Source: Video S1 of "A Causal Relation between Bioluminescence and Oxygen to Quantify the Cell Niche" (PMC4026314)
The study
The authors combine experiments and a mathematical model to ask how oxygen availability and luciferin transport affect the light emitted by luciferase reporter cells in a 3D gel.

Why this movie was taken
It records light output over space and time for comparison with the model. Human 293T cells stably expressing firefly luciferase (and eGFP, not imaged here) are embedded at about 1 million per ml in 2% agarose discs, 8 mm wide and 2 mm thick, between two glass plates, so exchange with the medium is through the rim. Medium with 47 µM luciferin is added and gels are viewed from above in an IVIS 100 at 37°C. Three discs, top to bottom: gels after 1, 2 and 3 days of culture. Colour is emitted light, purple (0) to red (4 × 10^6 p s−1 cm−2). Exposures last 1 min, every 5 min for 3 h, every 10 min for 5 h, then every 30 min for 4 h; the clock is printed.

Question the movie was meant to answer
How is emitted light distributed across the gel over time after luciferin addition, and does this differ with days in culture?

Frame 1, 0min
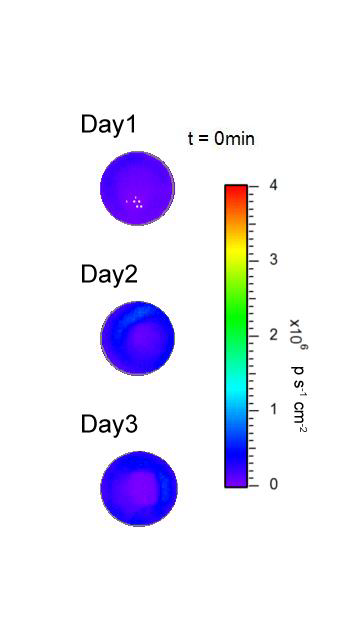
Each disc is a small avascular tissue model: human 293T cells held in agarose, with medium reaching them only through the rim. Their constitutively made firefly luciferase uses ATP to activate luciferin, then oxidises it with O2 and releases a photon. Light therefore reports how much active enzyme is present and whether luciferin, ATP and oxygen meet there, so it is not a simple cell count. Luciferin must diffuse up to 4 mm to the centre, which should take hours, and then enter the cells. Oxygen diffuses faster, but respiring cells consume it on the way, so the core is probably already hypoxic. The experiment asks which supply limits light at each place and time, and whether days of culture change this by altering cell number, survival or oxygen demand.

At time zero, luciferin has barely entered. The day 1 gel emits almost nothing, while the day 2 and day 3 gels already glow weakly in an outer zone, below about 1 × 10^6 p s−1 cm−2, around a nearly dark centre. Outer cells are thus the first to receive substrate. The stronger early signal in the older gels may mean more cells near the rim, though slightly earlier or uneven luciferin entry could also explain it, since the glow is lopsided. A dark core cannot yet distinguish missing luciferin from missing oxygen or dead cells.

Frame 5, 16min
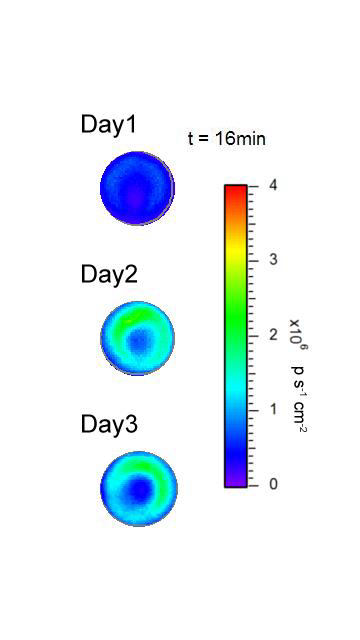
Outer-zone cells are now taking up luciferin and converting it to light, still mostly limited by substrate supply. All three discs brighten and their dark cores shrink. The brightest part of the outer band reaches about 2.4 × 10^6 p s−1 cm−2 at day 2 and about 2.1 × 10^6 at day 3, against roughly 0.7 × 10^6 at day 1. The day 2 band rises fastest early and then slows, as expected if the gradient driving luciferin inward is flattening.

The zone of brightest cells also shifts inward, from near the rim toward mid-radius, as an advancing luciferin front would do. Each band stays strongest on the same flank, so entry or cell density is probably uneven around the gel.

The older gels' larger output suggests more luciferase-bearing cells, though cell number is not measured here. Diffusion over 16 minutes should cover only about 1 mm, so the day 2 core's weak glow came sooner than I suggested; scattered light or medium seeping along the glass could explain it. Day 3 keeps a darker core, perhaps through greater oxygen consumption or cell loss, but slower luciferin arrival remains possible.

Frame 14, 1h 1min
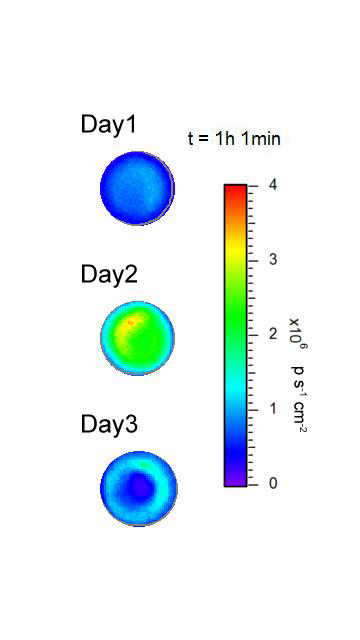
Luciferin is still filling the day 1 and day 2 gels, but the day 3 cells have begun to lose something else they need, most likely oxygen. The day 2 core fills in to just over 2 × 10^6 p s−1 cm−2 and its brightest zone passes 3 × 10^6. Day 1 also fills in, to about 0.8 × 10^6, so neither core yet shows an oxygen shortage.

Day 3 cells brighten until about half an hour, then fade. The core drops from roughly 0.7 to 0.2 × 10^6, proportionally more than the ring, so fading scattered light alone cannot explain it. Because the core glowed first, late luciferin arrival or existing cell loss no longer suffices, and it was probably less hypoxic at the start than I suggested. Fresh medium and handling may have brought in oxygen that respiration then consumed faster than the rim could replace it. Luciferase usually loses light only at very low oxygen. ATP loss or product inhibition could contribute.

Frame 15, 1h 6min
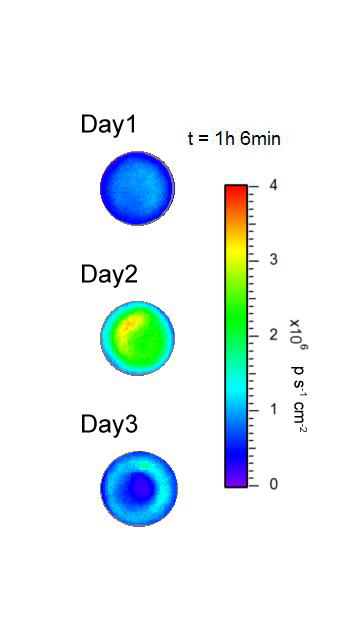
The three gels keep their courses over these five minutes, with only small changes. Day 3 cells remain in decline: the dark core is slightly wider, near 0.2 × 10^6 p s−1 cm−2, and the surrounding ring is a little dimmer. This fits oxygen use still outpacing supply through the rim, though one step is too small to exclude ATP loss or product inhibition.

Day 1 cells are slightly brighter at their centre, about 0.9 × 10^6, so luciferin entry is probably still raising their output slowly. In day 2, the one-sided band holds near 3.3 × 10^6 while the core creeps up from about 2.2 to 2.3, so the core is still catching up. Its lag is therefore best read as unfinished luciferin filling, and this gel gives no sign of oxygen limitation yet.

The outermost edge of each gel is dimmer than the zone just inside, despite having the best supply, probably because scattered light escapes sideways there or fewer cells contribute.

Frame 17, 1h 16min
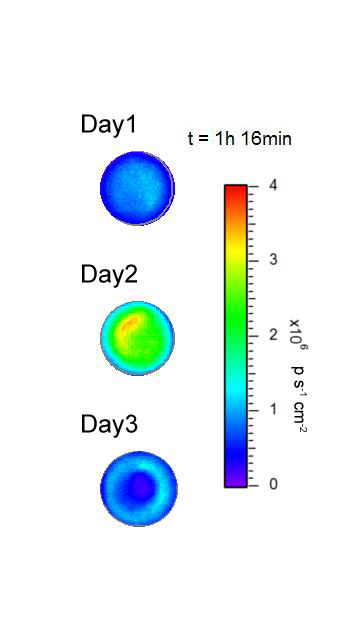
The day 3 cells are still losing output, and the loss now clearly includes the ring as well as the core. The ring's brightest patch drops from about 1.6 to 1.3 × 10^6 p s−1 cm−2, while the core stays at about 0.2 × 10^6 and widens slightly. The core emits too little for its lost scattered light to explain this, so ring cells themselves are probably dimming, as expected if the oxygen-poor zone is spreading outward.

The day 2 cells emit more light yet are still rising: their core gains, from about 2.3 to 2.4 × 10^6, and nearly matches most of the surrounding gel, leaving only the one-sided band near 3.3 clearly brighter. This weakens product inhibition as the cause of the day 3 fading, since inhibitor should build up fastest where most light is made, although output per cell is unknown. ATP loss remains possible and could itself follow from hypoxia.

The day 1 centre is also still filling, from about 0.9 to nearly 1.0 × 10^6, with no dark core, while its outer zone has stopped rising. Oxygen does not yet appear to limit these cells.

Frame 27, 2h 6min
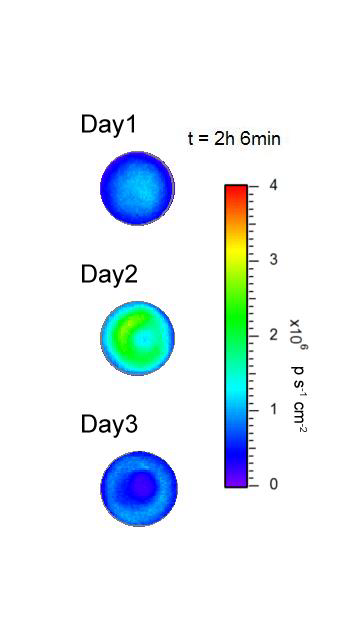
The day 2 cells have now turned from filling with luciferin to losing output, starting in the core, as the day 3 cells did about an hour earlier. The core keeps brightening until nearly 1h 30min and then breaks sharply: within about ten minutes a dark spot appears just off centre and widens. By now the core has fallen by almost half, from about 2.4 to 1.25 × 10^6 p s−1 cm−2, while the band drops only a fifth, from about 3.3 to 2.6. Such a sudden, core-first fall fits respiration using up the gel's starting oxygen. In other luciferase cells, removing oxygen dims the light and re-aeration restores it [PMC3723249].

Day 2's rise no longer argues against product inhibition, since these cells now fade too, but inhibition should hit the brightest band hardest, and the dimmer core loses more. ATP loss remains possible, although unstressed cells normally hold it well in excess of luciferase's needs [PMC5117186].

The day 3 ring sinks to about 0.8 × 10^6 and levels off, perhaps nearing a balance of oxygen supply and use. The day 1 centre rises to about 1.05 × 10^6 with no dark core, so oxygen demand there is probably lower, but its margin has slipped by about a tenth since 1h 30min. The later onset at day 2 than at day 3 fits demand rising with culture time.

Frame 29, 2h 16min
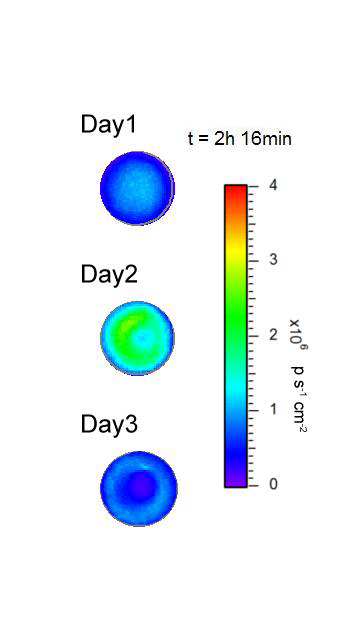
The three gels change little over these ten minutes, so the supply and use of whatever limits light are shifting only slowly. The day 2 cells still emit most, with the band near 2.6 × 10^6 p s−1 cm−2 and the core near 1.2 × 10^6. The core's steep fall has almost stopped, without recovery, as expected if oxygen entering through the rim now nearly matches respiration, though ten minutes is too short to show a true steady state. The day 3 cells also hold their pattern, with the ring near 0.8 × 10^6 and the core near 0.2 × 10^6.

The day 1 cells are beginning to fade overall. Their centre only eases, from about 1.05 to 1.02 × 10^6, close to frame-to-frame variation, but the outer zone continues a slightly faster decline. They still shine brightest centrally, so this is the reverse of the core-first loss in the older gels. Product inhibition, loss of active luciferase or falling luciferin would explain it better than oxygen shortage.

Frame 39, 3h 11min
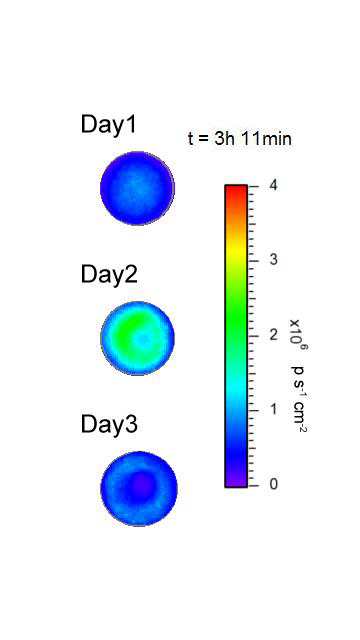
A slower loss now dominates where cells are best supplied with oxygen, so oxygen shortage alone no longer explains the fading. The day 1 cells clearly fade, and from the outside in: the margin loses about a quarter of its light while the centre slips less, from about 1.0 to just under 0.9 × 10^6 p s−1 cm−2, with no dark core forming. In day 2, the band falls from about 2.6 to 2.2–2.3 × 10^6 and the rim dims by a sixth, while the core stays near 1.2 × 10^6, reversing the earlier core-first pattern.

Outer cells met luciferin first, so they have probably worn out the most luciferase or built up the most inhibitory product. In another human cell line, luciferase lost activity faster the more luciferin it was given, mainly through its own turnover [PMC5117186]. Falling luciferin in the medium would also dim the rim first, and the movie cannot separate these. The steady day 2 core fits oxygen supply and use nearly in balance.

Day 3 barely changes: its ring stays near 0.8 × 10^6 around a core still near 0.2 × 10^6, with no clear recovery or further spread of the dark zone.

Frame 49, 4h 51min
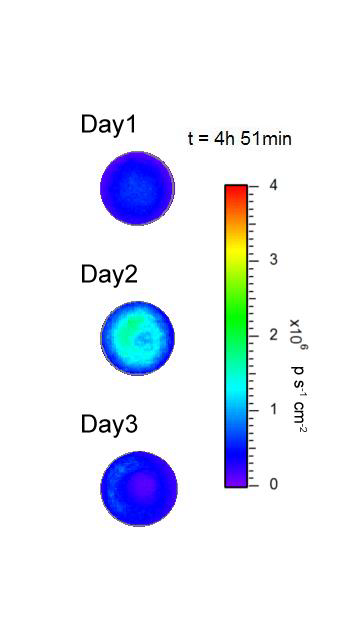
Light loss now runs through all three gels, but the day 3 ring has left its plateau and fades fastest, on one side most of all. Whole-gel output falls by about 30% at day 1, 26% at day 2 and 38% at day 3. Day 3's ring was even at about 0.75–0.8 × 10^6 p s−1 cm−2; now one flank is down to about 0.35–0.4, having lost half, while the opposite flank keeps about 0.55–0.6, and a small patch there briefly brightened at about 4h 30min. A process shared by every cell, such as wear of luciferase, would not pick a side. Local cell stress or loss, uneven oxygen use or uneven luciferin supply is more likely, but none was measured.

The smoother losses elsewhere, with the day 1 centre falling from about 0.9 to 0.6 and the day 2 band from about 2.2 to 1.7, still fit product inhibition, luciferase inactivation or falling luciferin. The day 2 core slips only from about 1.2 to 1.05, so its contrast with the band shrinks. Oxygen-limited cells may have turned over less luciferin and so kept more active enzyme.

The day 3 core dims further, to about 0.15. Its dark zone looks broader, though the fading ring alone could cause this without hypoxia spreading.

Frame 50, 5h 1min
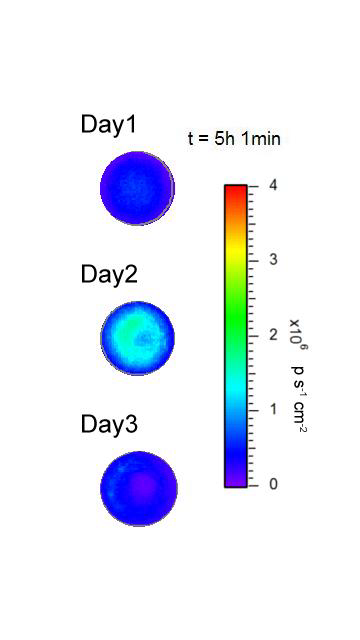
The cells carry on losing light, with no new phase in these ten minutes, but the day 3 gel loses it faster than the others. Whole-gel output falls by about 9% at day 3 against about 3% in each younger gel. Day 3's ring drops by roughly a tenth on average and remains brighter on the one flank that had faded least. The day 1 centre holds near 0.6 × 10^6 p s−1 cm−2, and the day 2 band slips from about 1.7 to 1.6.

The day 2 core holds near 1.0, so it stands out a little less from its fading band. This is what we would expect if the better-supplied cells are losing luciferase activity while oxygen in the core stays roughly balanced, though falling luciferin could look similar. The day 3 core stays below about 0.2 and the dim area around it grows slightly as the ring fades, which need not mean that hypoxia is spreading. Nor does the core brighten, so nothing suggests that its oxygen supply is recovering.

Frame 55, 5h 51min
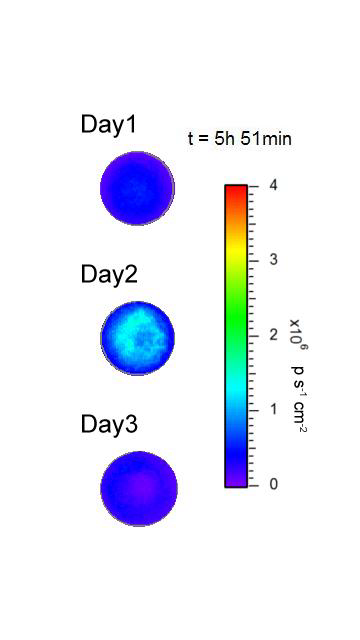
The day 3 cells are now losing light much faster than the younger gels, so the decline is not one shared process at one rate. Over 50 minutes day 3 output falls by a third, against about 13–15% at days 1 and 2. The average day 3 ring drops from about 0.43 to 0.28 × 10^6 p s−1 cm−2, and the flank that had held out now fades most, so the gel becomes more even around a core near 0.1. Cell damage, lost luciferase or faster local use of luciferin could add to the loss there; hypoxia alone need not, since the ring should be better supplied than the core.

The day 2 band falls from about 1.6 to 1.4 and its core from about 1.0 to 0.9, so the core still stands out as a dim spot but less strongly. The day 1 centre eases from just under 0.6 to 0.5. The shrinking day 2 contrast comes from outer cells fading a little faster, probably through product inhibition or lost luciferase activity, not from a recovering core. Falling luciferin in the medium remains possible, since margins dim too.

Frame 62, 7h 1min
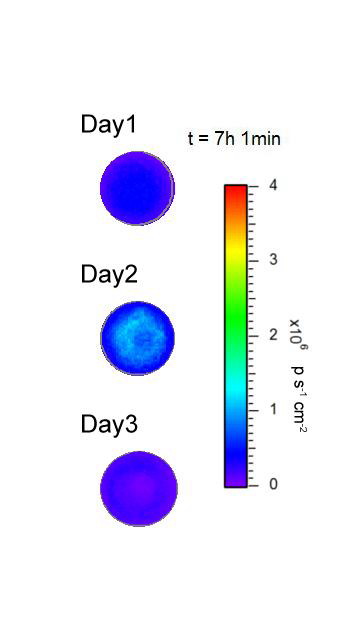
Light loss in the day 2 core, slow until now, has quickened, so few cells are still shielded from it. Over 70 minutes the core falls by about a fifth, from about 0.9 to 0.75 × 10^6 p s−1 cm−2, while the surrounding band loses about a quarter, from about 1.4 to 1.0. Core cells have probably now built up enough inhibitory product, or lost enough active luciferase, to fade almost as the outer cells do. Renewed oxygen loss is less likely because the core does not darken ahead of its band, though less scattered light from that band could contribute.

The day 1 gel fades most slowly, its centre easing from about 0.5 to 0.4 with no dark core. Day 3 loses more than a third again, its ring sinking to about 0.2 around a core near 0.1 or below. This pace, a halving in about two hours, is faster than luciferase wear alone should be at 47 µM luciferin: in another human cell line with protein synthesis blocked, activity halved in about 2 h at 1 mM but about 2 days at 10 µM [PMC5117186]. Falling luciferin or failing cells probably add to it. Day 2 cells still emit most.

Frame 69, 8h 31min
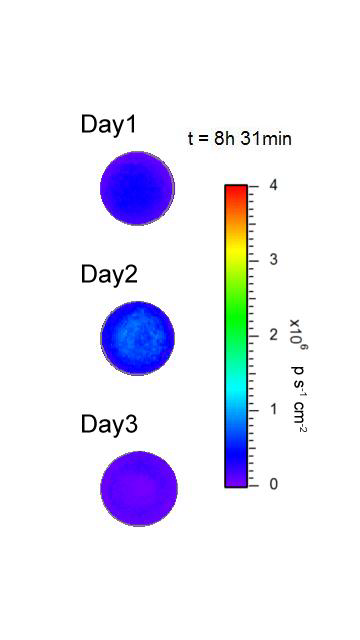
The cells keep losing light gradually, and the rate still rises with culture age: over 90 minutes whole-gel output falls by about 15% at day 1, a quarter at day 2 and a third at day 3. The day 2 band falls from about 1.0 to 0.75 × 10^6 p s−1 cm−2, proportionally more than its core, which slips from about 0.75 to 0.6, so the two are now close. The day 3 ring slips from about 0.2 to 0.1 around a faint core, while the day 1 centre barely drops, from about 0.4 to 0.36.

Product inhibition or lost luciferase activity may act everywhere, but cells in the older gels probably have an added burden, such as hypoxia lowering ATP and enzyme replacement, cell loss, or faster luciferin use. The movie cannot separate these. Because the day 2 band fades faster than the core, a fresh, core-first oxygen shortage is unlikely there. The former core may have kept more working luciferase because it made less light earlier, though it also lies furthest from any loss of luciferin at the rim.

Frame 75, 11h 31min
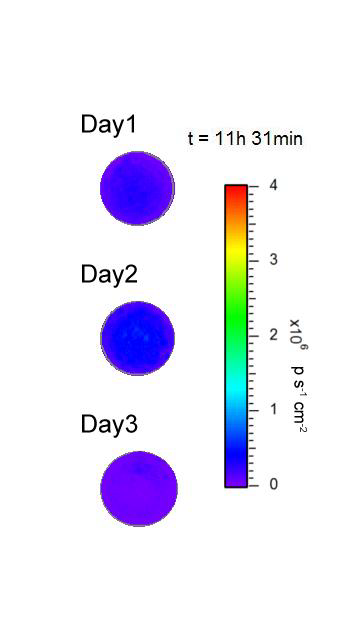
The cells in all three gels now emit little light, and in day 2 the pattern once drawn by oxygen has reversed. Over three hours its band falls from about 0.75 to 0.45 × 10^6 p s−1 cm−2 but its core only from about 0.6 to 0.5, so the two become equal by about 10 h and the former dark core is now slightly the brighter. Outer cells have probably lost more enzyme activity or accumulated more inhibitor, having made the most light, although falling luciferin and light escaping at the edge could also favour the centre.

The day 1 centre eases from about 0.36 to 0.25. Day 3 fades to about 0.1 or below and its ring merges with the core, too near the bottom of the scale to show whether hypoxia persists. The older gels still fade proportionally faster, by about 40% against 30% at day 1, supporting an added burden there, although the day 3 figure is uncertain at this level. Low late light cannot be read as low cell number: day 3 cells outshone day 1 cells early but now emit least.

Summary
Human 293T cells in agarose glow where luciferase, luciferin, ATP and oxygen meet, and both luciferin and oxygen enter through the rim. At 0 min the gels are nearly dark, with faint outer zones at days 2 and 3. Over the first hour, luciferin entry probably drives the brightening, and the brightest zone moves inward. Day 1 fills in without a dark core, and the day 2 band passes 3 × 10^6 p s−1 cm−2. Day 3 peaks at about half an hour, then loses light proportionally most in its core, leaving a ring by 1h 6min. The day 2 core fills until nearly 1h 30min, then breaks sharply and loses almost half its light by 2h 6min. This is probably respiration outpacing oxygen supply, sooner where demand is higher. A slower, margin-first fading begins at day 1 by about 1h 40min and dominates the well-supplied outer cells by 3h 11min, probably through product inhibition or luciferase loss, though falling luciferin could contribute. It is fastest at day 3, where from 3h 11min to 4h 51min one flank of the ring loses half its light and the other about a quarter. Day 2's core and band become equal only by about 10 h. By 11h 31min all gels are dim: about 0.25 and 0.5 × 10^6 at the centres of days 1 and 2, and 0.1 or less at day 3.

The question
The movie answers clearly for these three discs, but only partly for culture age in general, with one disc per age, and only partly for cause. Light starts in the outer zone of the older gels (0 min), then spreads inward. Day 1 stays dim and, once filled, brightest centrally. Day 2 is brightest, with an off-centre band that stands out around a weak core after the core darkens (2h 6min, 3h 11min). Day 3 forms a ring around a dark core (1h 6min). These differences then fade, and the day 2 core ends slightly brighter than its band (11h 31min). Lit cores that later darken suggest oxygen limitation in older gels, but oxygen, ATP, luciferin and cell number were not measured.

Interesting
1. Light does not rank with culture age. Day 2's total output exceeds day 3's throughout, and day 1 overtakes day 3 by about 1h 30min. Cells may multiply until hypoxia or death lowers output. The ranking is clear, the cause uncertain. Replicate gels with eGFP and viability imaging, DNA content and oxygen probes would test it.

2. The day 2 core held near 1.2 × 10^6 from 2h 6min to 3h 11min while its band faded, and it ended slightly the brighter. Low oxygen may slow turnover and so spare luciferase, which in cells loses activity faster at higher luciferin [PMC5117186]. The pattern is clear, the mechanism a guess. Late re-dosing with luciferin, lysate assays of core and rim with excess ATP, and gels at set oxygen levels would separate the causes.

3. The gels are lopsided: the day 2 band favours one flank, and the day 3 ring later fades much faster on one flank than the other. Uneven cell seeding, leakage along the glass, or local cell loss could cause this. The asymmetry is clear in these discs. Mapping eGFP, viability and a fluorescent tracer, then rotating gels, would test it.

